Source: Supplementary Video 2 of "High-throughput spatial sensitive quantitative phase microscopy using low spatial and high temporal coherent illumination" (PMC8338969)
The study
The authors build a reflection-mode interference microscope that measures optical phase delay (which depends on thickness and refractive index) without labels. They compare white light, filtered white light, lasers and a pseudo-thermal source (laser light passed through a rotating diffuser and a multimode fibre), then test the microscope on a resolution chart, a thin waveguide, live sperm and placenta sections.

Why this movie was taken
It is the live-cell test with the pseudo-thermal source. Living human sperm from the high-motility fraction, diluted in culture medium, sit in a 170 µm deep PDMS chamber on a reflective silicon wafer under a coverslip. They are unstained. Objective: 60×/1.2 NA water immersion. Each frame is a single panel, a phase map computed from one interferogram; colour codes phase in radians (apparently blue low, red high; no colour bar is visible). Interferograms were acquired at 30 frames per second; playback speed is not stated, and about half the movie frames are repeats. No clock or scale bar is visible.

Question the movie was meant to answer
What can be seen of living sperm cells in single-shot phase maps, and what do they do from frame to frame?

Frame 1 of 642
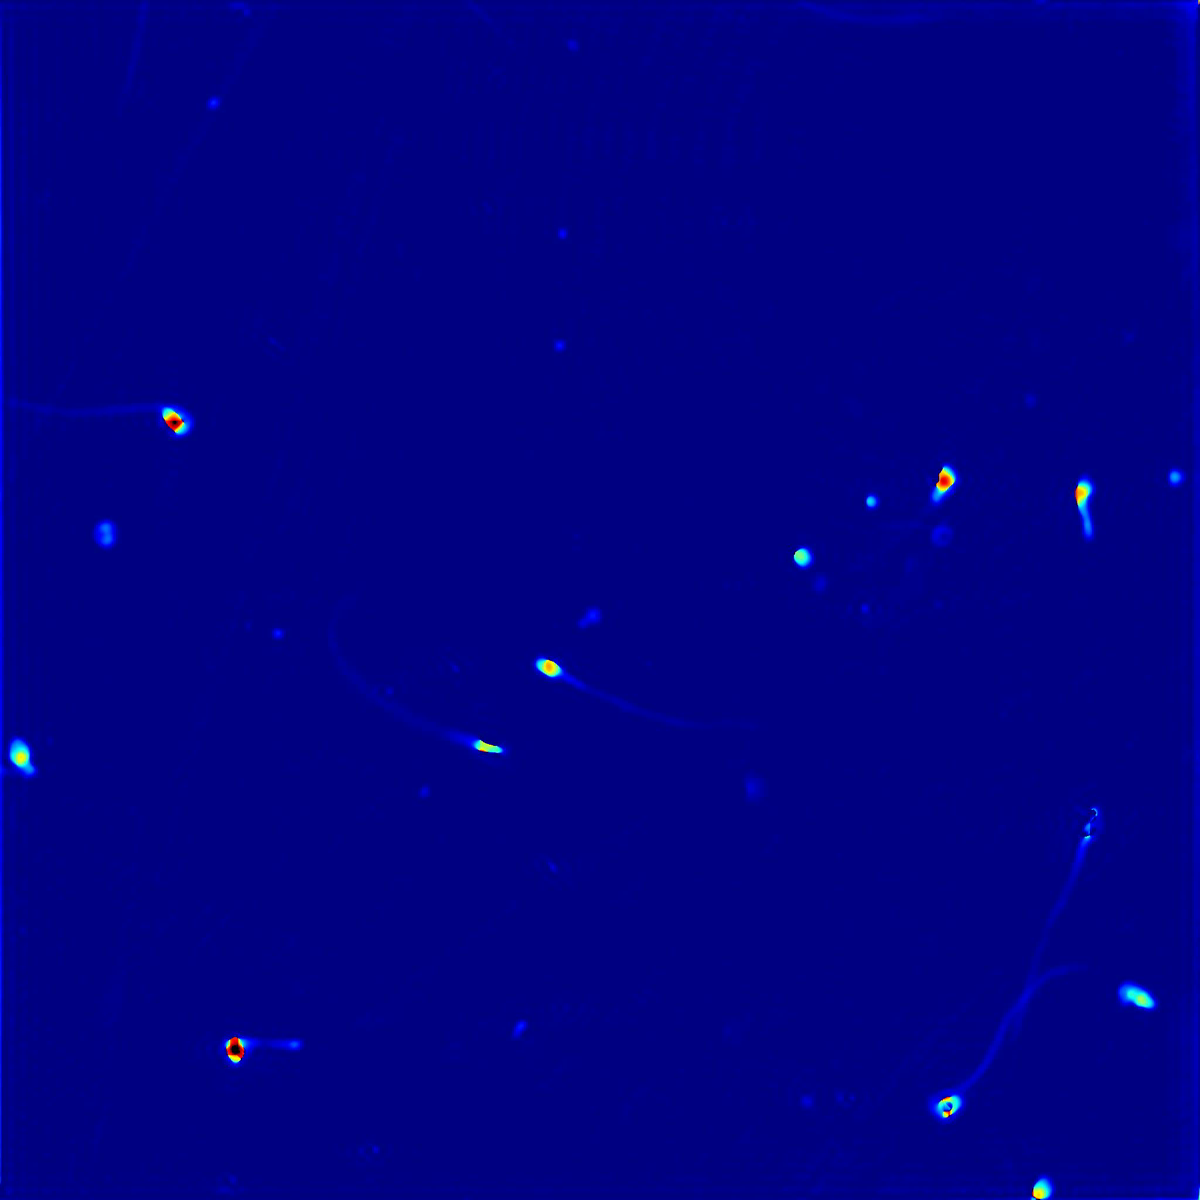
Human sperm are built to carry a compact genome under their own power. Protamine-packed DNA fills a flattened, dense head, a midpiece sheathed in mitochondria follows, and a long flagellum bends as ATP-driven dyneins slide its microtubule doublets. In sperm generally, the travelling bends push the cell forward, with ATP from mitochondria and from glycolysis along the tail. Here the unstained cells, selected for high motility, swim in a chamber far deeper than a head is long, so they can roll, tilt and leave focus. The movie asks whether one phase exposure can capture both head and thin tail while the cell moves.

In this frame, heads delay light most, as expected from dense chromatin, while flagella add only a faint delay that fades toward their tips. Two cells near the middle show long, gently curved tails; one has a narrow head, probably seen edge-on. At lower right, two flagella cross or lie together between widely separated heads. Broken values inside some heads are probably phase-unwrapping errors, not holes in the nucleus. Several heads show little or no tail, perhaps because it is tilted out of focus. Small round bodies may be debris or detached cytoplasm. One frame cannot show which cells are swimming.

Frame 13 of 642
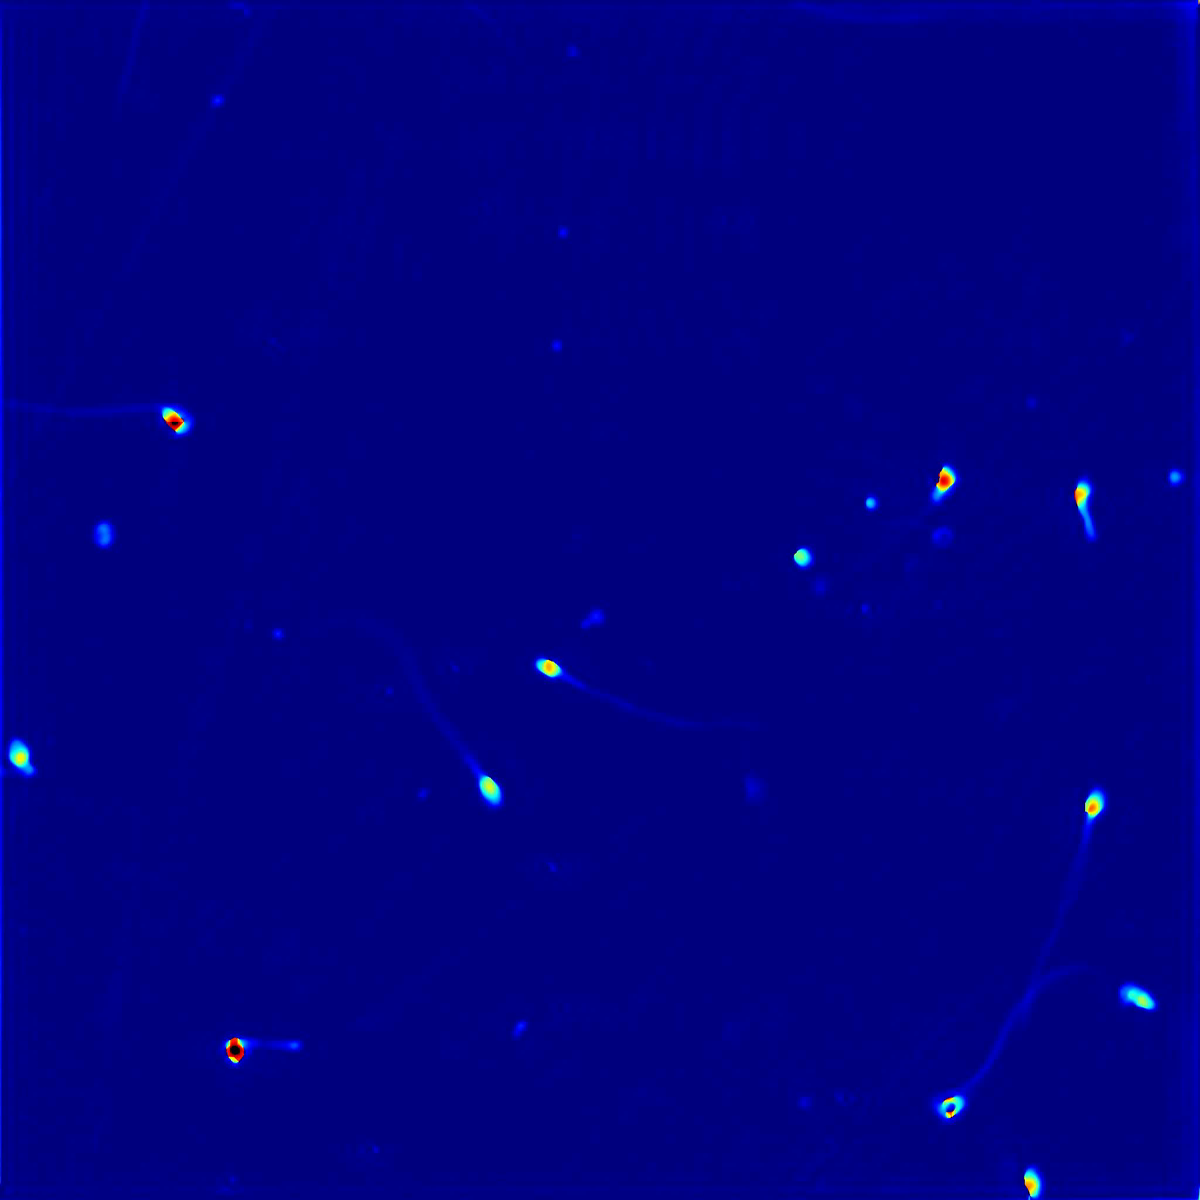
One sperm near the middle bends its flagellum the opposite way and rolls its head. Its tail keeps its initial curve at first, then quickly straightens and bends the other way, while the head swings sideways and turns with little forward progress. The head also widens from a sliver to an oval whose peak delay is mostly lower, supporting the edge-on reading: turning a flattened nucleus face-on shortens the light path through its chromatin. Dynein activity probably switched sides of the axoneme, though rolling of a curved tail could contribute to the apparent reversal.

At lower right, the upper of the two cells with crossing tails rocks its head and flexes its flagellum, staying close to its neighbour. Its head phase recovers, confirming that the broken values were not a nuclear defect. A cell at the lower edge shifts slightly. Most other heads barely move, and the neighbouring long tail keeps its shape; these cells may be stuck to a surface or immotile.

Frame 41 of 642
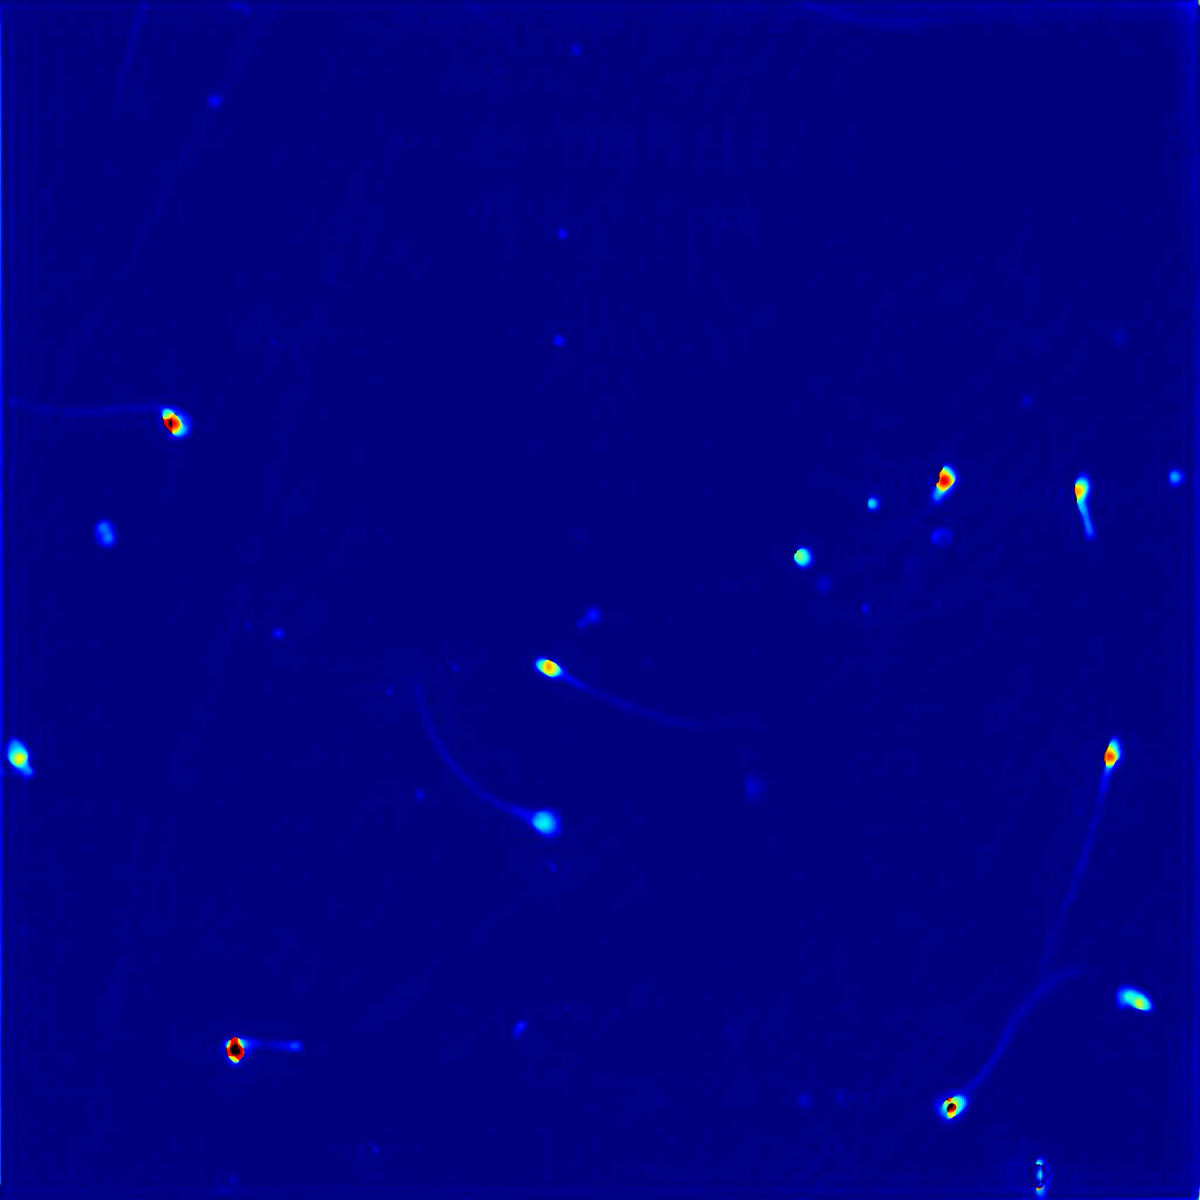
The middle sperm now turns its beating into forward travel, advancing about two head lengths, head first, as bends pass along its flagellum. Its tail alternates between curves of opposite sense and a clear S shape, while the head swings from side to side. Dyneins on opposite sides of the axoneme are probably active in turn, and the yawing head is the recoil from each bend. The head also goes from a broad, low-delay oval to a narrow, high-delay profile and back to a rounded, low-delay one. That sequence fits the flat nucleus rolling through edge-on, although tilt or defocus may add to the final rounding.

At lower right, the upper sperm swims away from its neighbour, drawing its tail along, so the crossing flagella were not firmly stuck together. Its head narrows and gains delay, probably another roll. The neighbour's head and the second long-tailed cell stay put without a visible beat, supporting immotility or adhesion. The cell at the lower edge breaks into fragments, probably an edge or unwrapping error rather than damage.

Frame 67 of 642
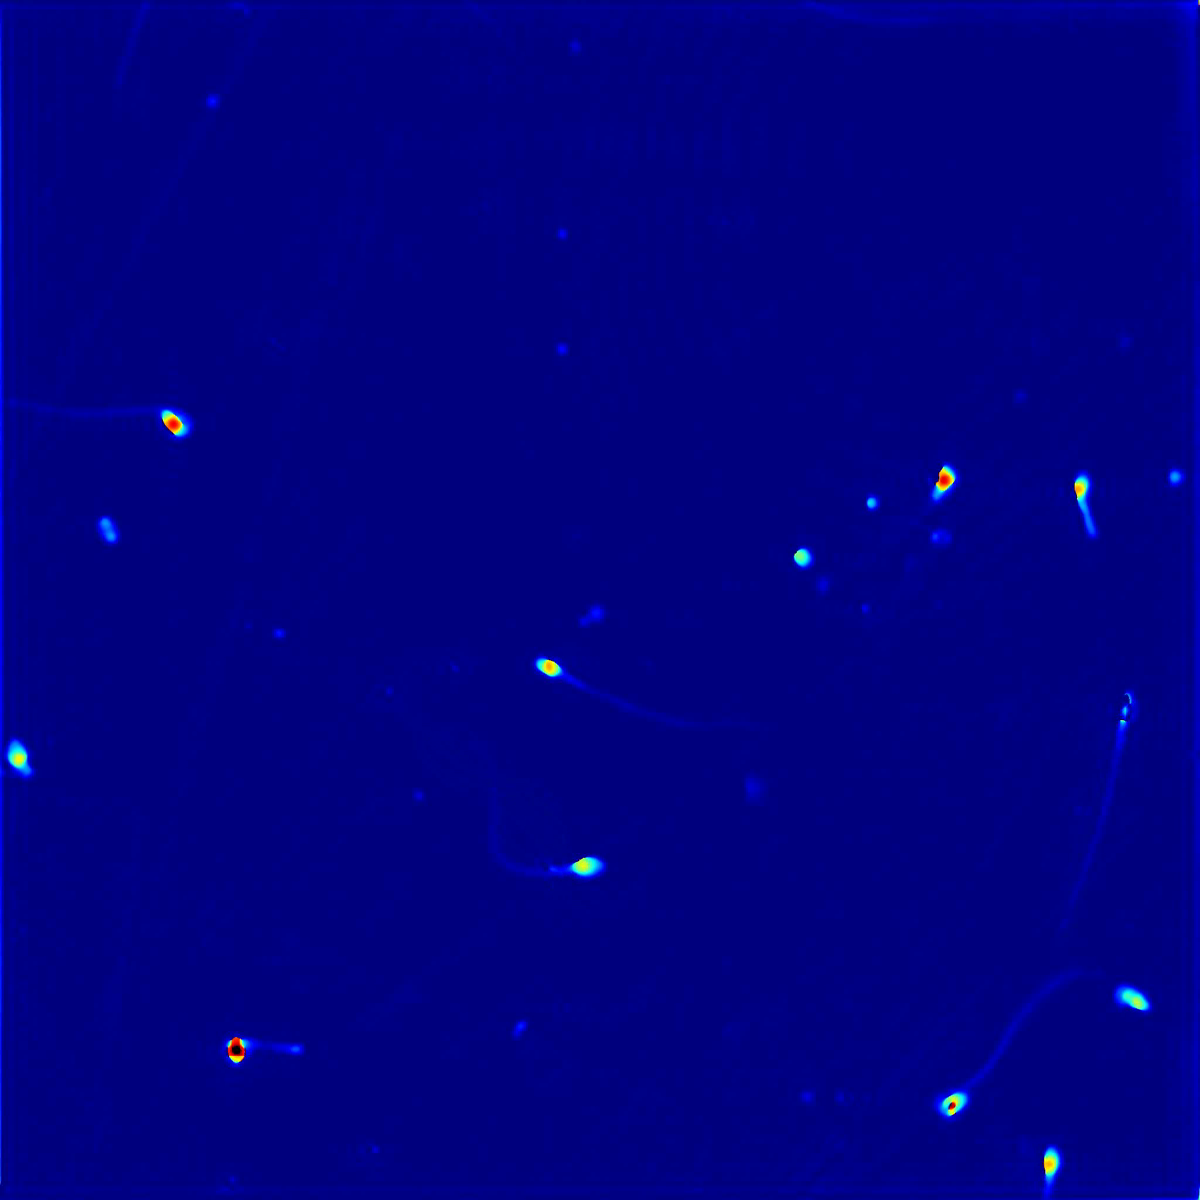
The middle sperm keeps swimming, covering about two more head lengths while its head swings widely across its path. Its flagellum arches one way, returns through a nearly straight shape, then folds into a tight hook just behind the head. The strongest bend now lies near the midpiece, where active dyneins probably start a new bend whose recoil turns the head. The head alternates between thin and broad, low-delay profiles, so rolling apparently continues.

At lower right, the upper sperm advances nearly one and a half head lengths with much less yaw and draws its tail almost clear of its neighbour's. Its head narrows to a broken sliver, recovers, then narrows again, suggesting repeated edge-on rolls; steep phase there probably defeats unwrapping.

The lower-edge cell's intact head returns and creeps into view, supporting the earlier artefact reading and suggesting it is motile too. The neighbour and the second long-tailed cell remain still, so motile cells share the field with stuck or inactive ones.

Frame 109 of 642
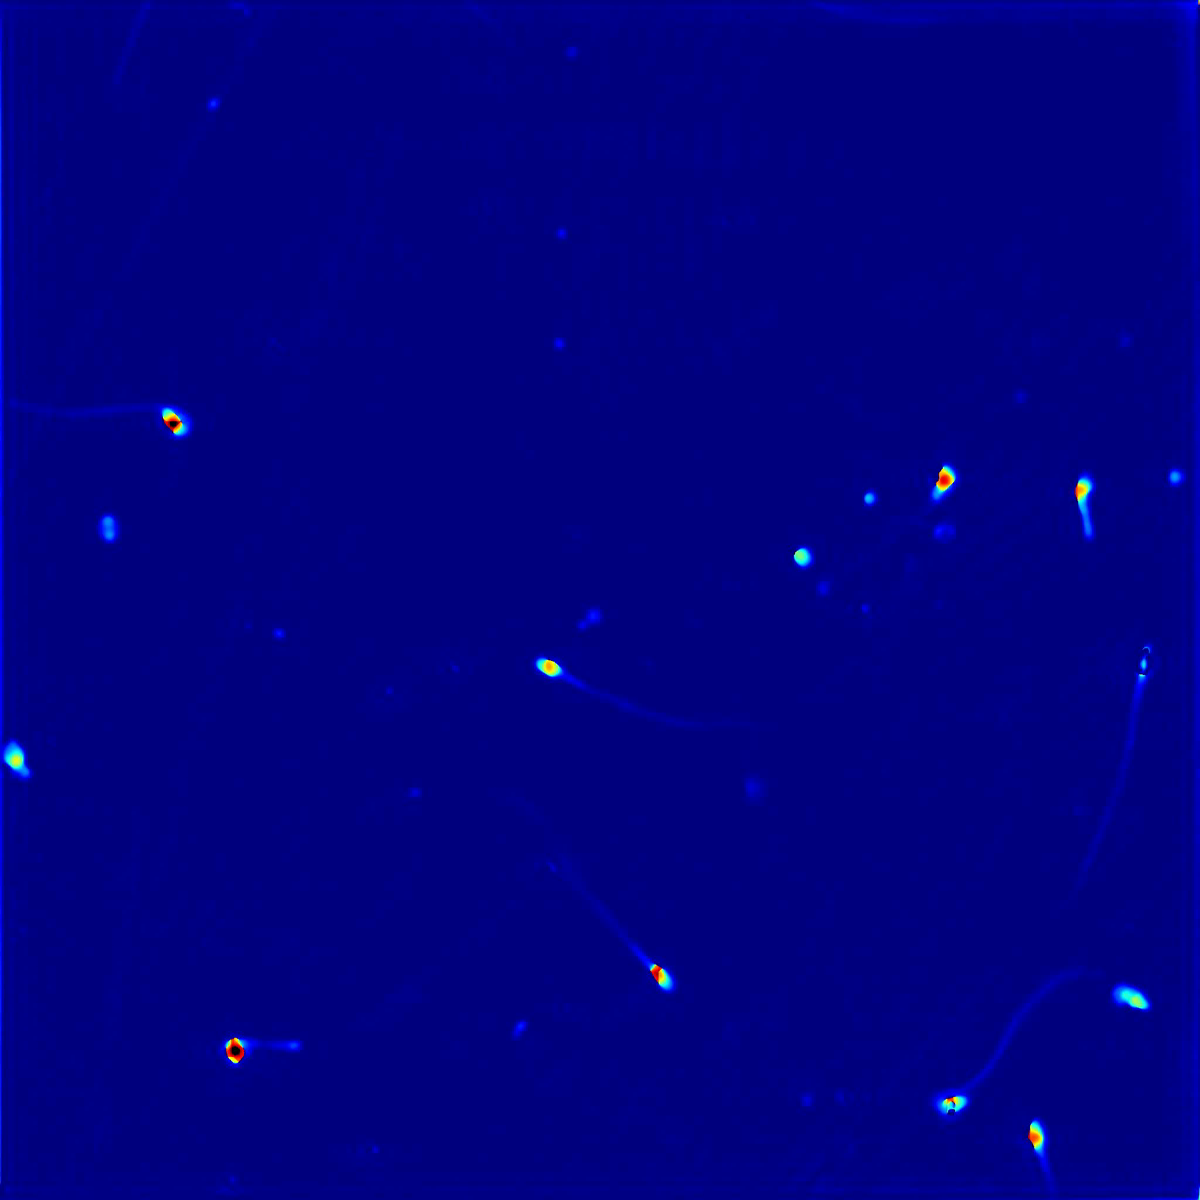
The middle sperm releases its tight hook and swims on, covering about four head lengths, its longest run so far, along a path turned obliquely toward the lower edge. The flagellum first straightens, swinging the head to the new heading, then passes through an S, a long arch and an opposite sharp bend behind the head before straightening again. Opposing bends probably largely cancel sideways, leaving net forward thrust; the head meanwhile alternates between broad, low-delay and narrow, high-delay or broken profiles, as expected if rolling continues. Human sperm commonly beat at 10–20 Hz, so 30 exposures per second sample each cycle too sparsely to read the beat rhythm.

The right-hand sperm advances about one and a half head lengths, its visible tail now clear of its neighbour's. The lower-edge cell moves inward head first, bringing its flagellum into view and confirming motility. The neighbour's head rocks or unwraps poorly, but its tail stays fixed. Small round bodies only jiggle, probably Brownian motion, unlike the swimmers' directed travel.

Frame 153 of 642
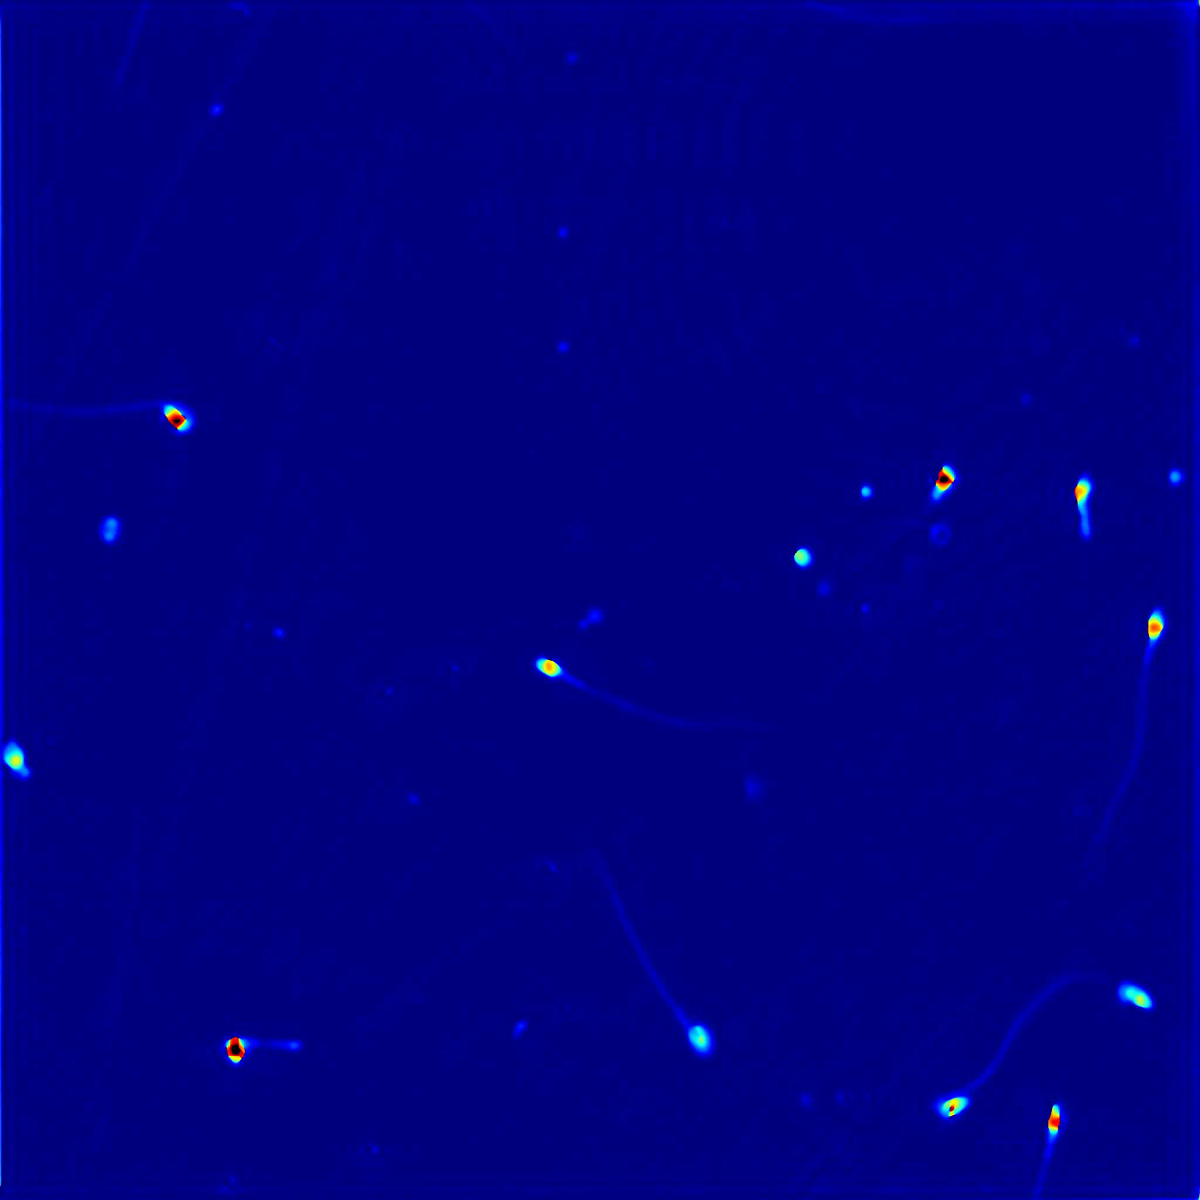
The middle sperm now swims in a stop-and-go way and gains only about two and a half head lengths, well below its previous run over a similar number of frames. Its flagellum flips from one curve to the other within an exposure or two, throwing the head across the path, then often holds its new shape for several exposures while the head gains little; most of the travel comes with the flips and one surge midway. It ends nearly straight on much the same oblique heading, almost unchanged over the last four exposures (about 0.1 s). The right-hand sperm's tail keeps changing meanwhile, so the hold is the cell's own. Dynein-driven bending probably slows or pauses between strokes, though a beat close to the exposure rate could also look frozen. Its head ends broad and low in delay, probably face-on after another partial roll.

The right-hand sperm covers just over one head length with a nearly straight tail and little yaw. Its head switches repeatedly between an intact oval and a broken sliver, so it probably keeps rolling, though sparse sampling hides the rate. The lower-edge cell advances less than one head length and swings its heading and flagellum.

The neighbour's head values break and recover with hardly any displacement, favouring unwrapping error over rocking. The second long-tailed cell remains still.

